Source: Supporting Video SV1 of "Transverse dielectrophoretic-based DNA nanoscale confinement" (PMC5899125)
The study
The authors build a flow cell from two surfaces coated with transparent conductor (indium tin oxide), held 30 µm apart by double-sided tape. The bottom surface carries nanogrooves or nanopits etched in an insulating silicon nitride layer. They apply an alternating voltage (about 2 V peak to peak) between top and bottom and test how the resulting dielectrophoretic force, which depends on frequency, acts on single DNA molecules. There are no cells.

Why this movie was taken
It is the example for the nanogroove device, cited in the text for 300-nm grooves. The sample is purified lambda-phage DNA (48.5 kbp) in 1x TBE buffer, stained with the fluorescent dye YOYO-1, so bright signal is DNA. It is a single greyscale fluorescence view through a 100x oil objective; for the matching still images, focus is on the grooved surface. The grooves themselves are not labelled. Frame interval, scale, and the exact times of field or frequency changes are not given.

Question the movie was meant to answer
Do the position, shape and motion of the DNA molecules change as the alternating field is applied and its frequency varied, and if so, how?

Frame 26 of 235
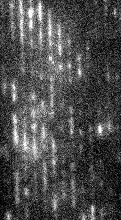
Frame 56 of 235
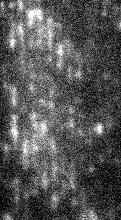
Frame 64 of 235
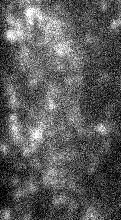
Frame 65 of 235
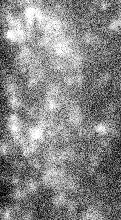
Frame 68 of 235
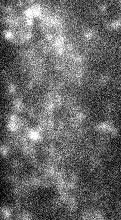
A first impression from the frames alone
DNA is caught by the grooves and freed again, repeatedly and within a few frames. Rounded, hazy coils become narrow, evenly spaced parallel lines at about frames 19-26, 90-97, 148-151 and 183-187. They lose alignment from about 51-56, 129-134 and 168-177. Untrapped haze stays beside sharp lines in several holds, so refocusing alone does not explain the change. Established: polarised DNA can be drawn into steep field gradients. Inference: switchable positive dielectrophoresis, with diffusion and entropic recoil enough for release. Voltage and frequency are not shown.

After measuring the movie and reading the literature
DNA switches in and out of grooves repeatedly
Four times in one movie, hazy DNA becomes thin streaks on fixed parallel grooves, and three times it spreads back into moving haze, as the source paper says; about a third of the first bright spots return in all four rounds.

No voltage or frequency trace and no control movie accompany this film, so what triggers each switch rests on the authors' word. The switching itself is real. Hazy, roughly round DNA becomes thin streaks on parallel lines four times and turns hazy again three times. The lines have the same spacing, tilt and phase in 4 of 4 captured periods, so they belong to the surface. Captures are half complete at frames 20, 91, 150 and 184, releases at 56, 131 and 172. Features narrow to about half across the grooves; lengthening along them is clear only in the first capture. Each switch takes four to eight frames, but the video is smoothed in time, so the true speed is unresolved.

Refocusing was tested directly. If haze were defocused streaks, a blurred captured image should match the haze equally well at all times. Instead the match is good just after release and decays in 3 of 3 releases, with growing best-fit blur, and it rises towards each next capture. The DNA moves. Two isolated spots also widen in hazy periods, so a small added focus shift remains possible. Repeated frames were ruled out, and brightness scaling cannot create lines.

The source paper says this. It cites this video for reversible loading and unloading in 300-nm grooves by changing frequency, within a fraction of a second; Figures 1, 6 and 7 show it. The nearest other work opened traps and frees beads and DNA at graphene edges by frequency.

Capture by positive dielectrophoresis fits but is inferred. Whether release needs only diffusion and recoil is undecided. Growing blur fits it, and no DNA gathers between grooves, but upward repulsion would also blur the image.

One small leftover is not in the paper: 28 of 86 first-capture spots recur in all four captures, against about four by chance, and the correlation between captures does not fall with more releases. The other 58 do not recur every time. Hazy frames give no groove-specific sign of tethering, and coil-scale images correlate only 0.35-0.49 across releases. Tethers, groove defects and limited wandering are all open, in one field of one movie. Sticking is a familiar nuisance. The finding is correct, but it is the paper's own headline result, so interest is low.

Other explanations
1. Refocusing alone: about 0.02. For: an isolated bottom-left spot is wider in hazy phases (sigma across grooves 1.5-2.3 px in holds, mostly 2.3-3.8 px in hazy phases), and the recurrence of sites is what unmoved, refocused streaks would also give. Against: a check, in 3 of 3 releases; haze and sharp lines coexist in holds; a second compact spot is only moderately wider in release 3 (2.1-2.3 px against 1.3-1.6). A small focus shift added to real release is not excluded.
2. Display scaling or spliced frames: rejected; no duplicate frames, and scaling cannot make a lattice. Temporal smoothing is real but cannot create the lines.
3. AC electro-osmotic flow as a contributor: about 0.2, not separable here.
4. Release by diffusion with weak field against negative dielectrophoresis: cannot tell.
5. Recurring sites. Tethered molecules, groove defects acting as stronger traps, or limited wandering. Against tethering: on-groove excess at 26 persistent sites in releases is 8-10 against 5-6 grey levels everywhere (SE 2-3), not groove-specific. Against limited wandering alone: correlation does not fall with cycle number and neighbouring grooves show none. Haze at the end of release 1 no longer resembles the first hold's groove map (0.07, null SD 0.06), yet hold 2 does (0.54). Against complete memory: 58 of 86 first-hold spots are not in all four holds, and hold images blurred to coil scale correlate only 0.35-0.49 across releases.

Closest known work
PMC5899125 (opened, read): the same movie and the same claim. Left over: per-frame timing, the focus test and site reuse.
PMC5709377 (opened, passages read): graphene-edge dielectrophoretic traps; beads trapped at 1 MHz, released at 10 MHz and retrapped, with released particles staying near the edge; DNA (10 kbp, 500 bp) trapped at 1 MHz and released at 10 MHz. Same: reversible frequency-switched trapping and easier retrapping of nearby particles. Differs: no grooves or streaks, designed point traps, no test for reuse of particular sites.
PMC4729827 (not opened; abstract opening seen): single-molecule DEP trapping of DNA at a nanopore.

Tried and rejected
Fixed camera pattern as the cause of site reuse: residuals of releases 1 and 2 correlate 0.02, lag-100 noise 0.003, rejected. DNA pushed onto the nitride in hazy frames: not found, while the same fold finds the lattice in all holds. Proof of tethering: the hold 2 map correlates with release 2 on the groove (0.45) but also 3 px off it (0.44 and 0.31), so not groove-specific. Image correlation within long holds also falls (0.65 and 0.56 from start to end of holds 2 and 4), so 'held' does not mean motionless, and late arrivals add to it. Gaussian fits in crowded areas failed or were unreliable; only two isolated spots are used. Streak lengths (median FWHM 2.5-3.2 µm if the pitch is 3.5 µm) are shorter than the paper's 6-8 µm, but the movie scale is not given and peak splitting shortens them, so this is unresolved. A mid-groove comparison in a check was miscoded and replaced by a check.

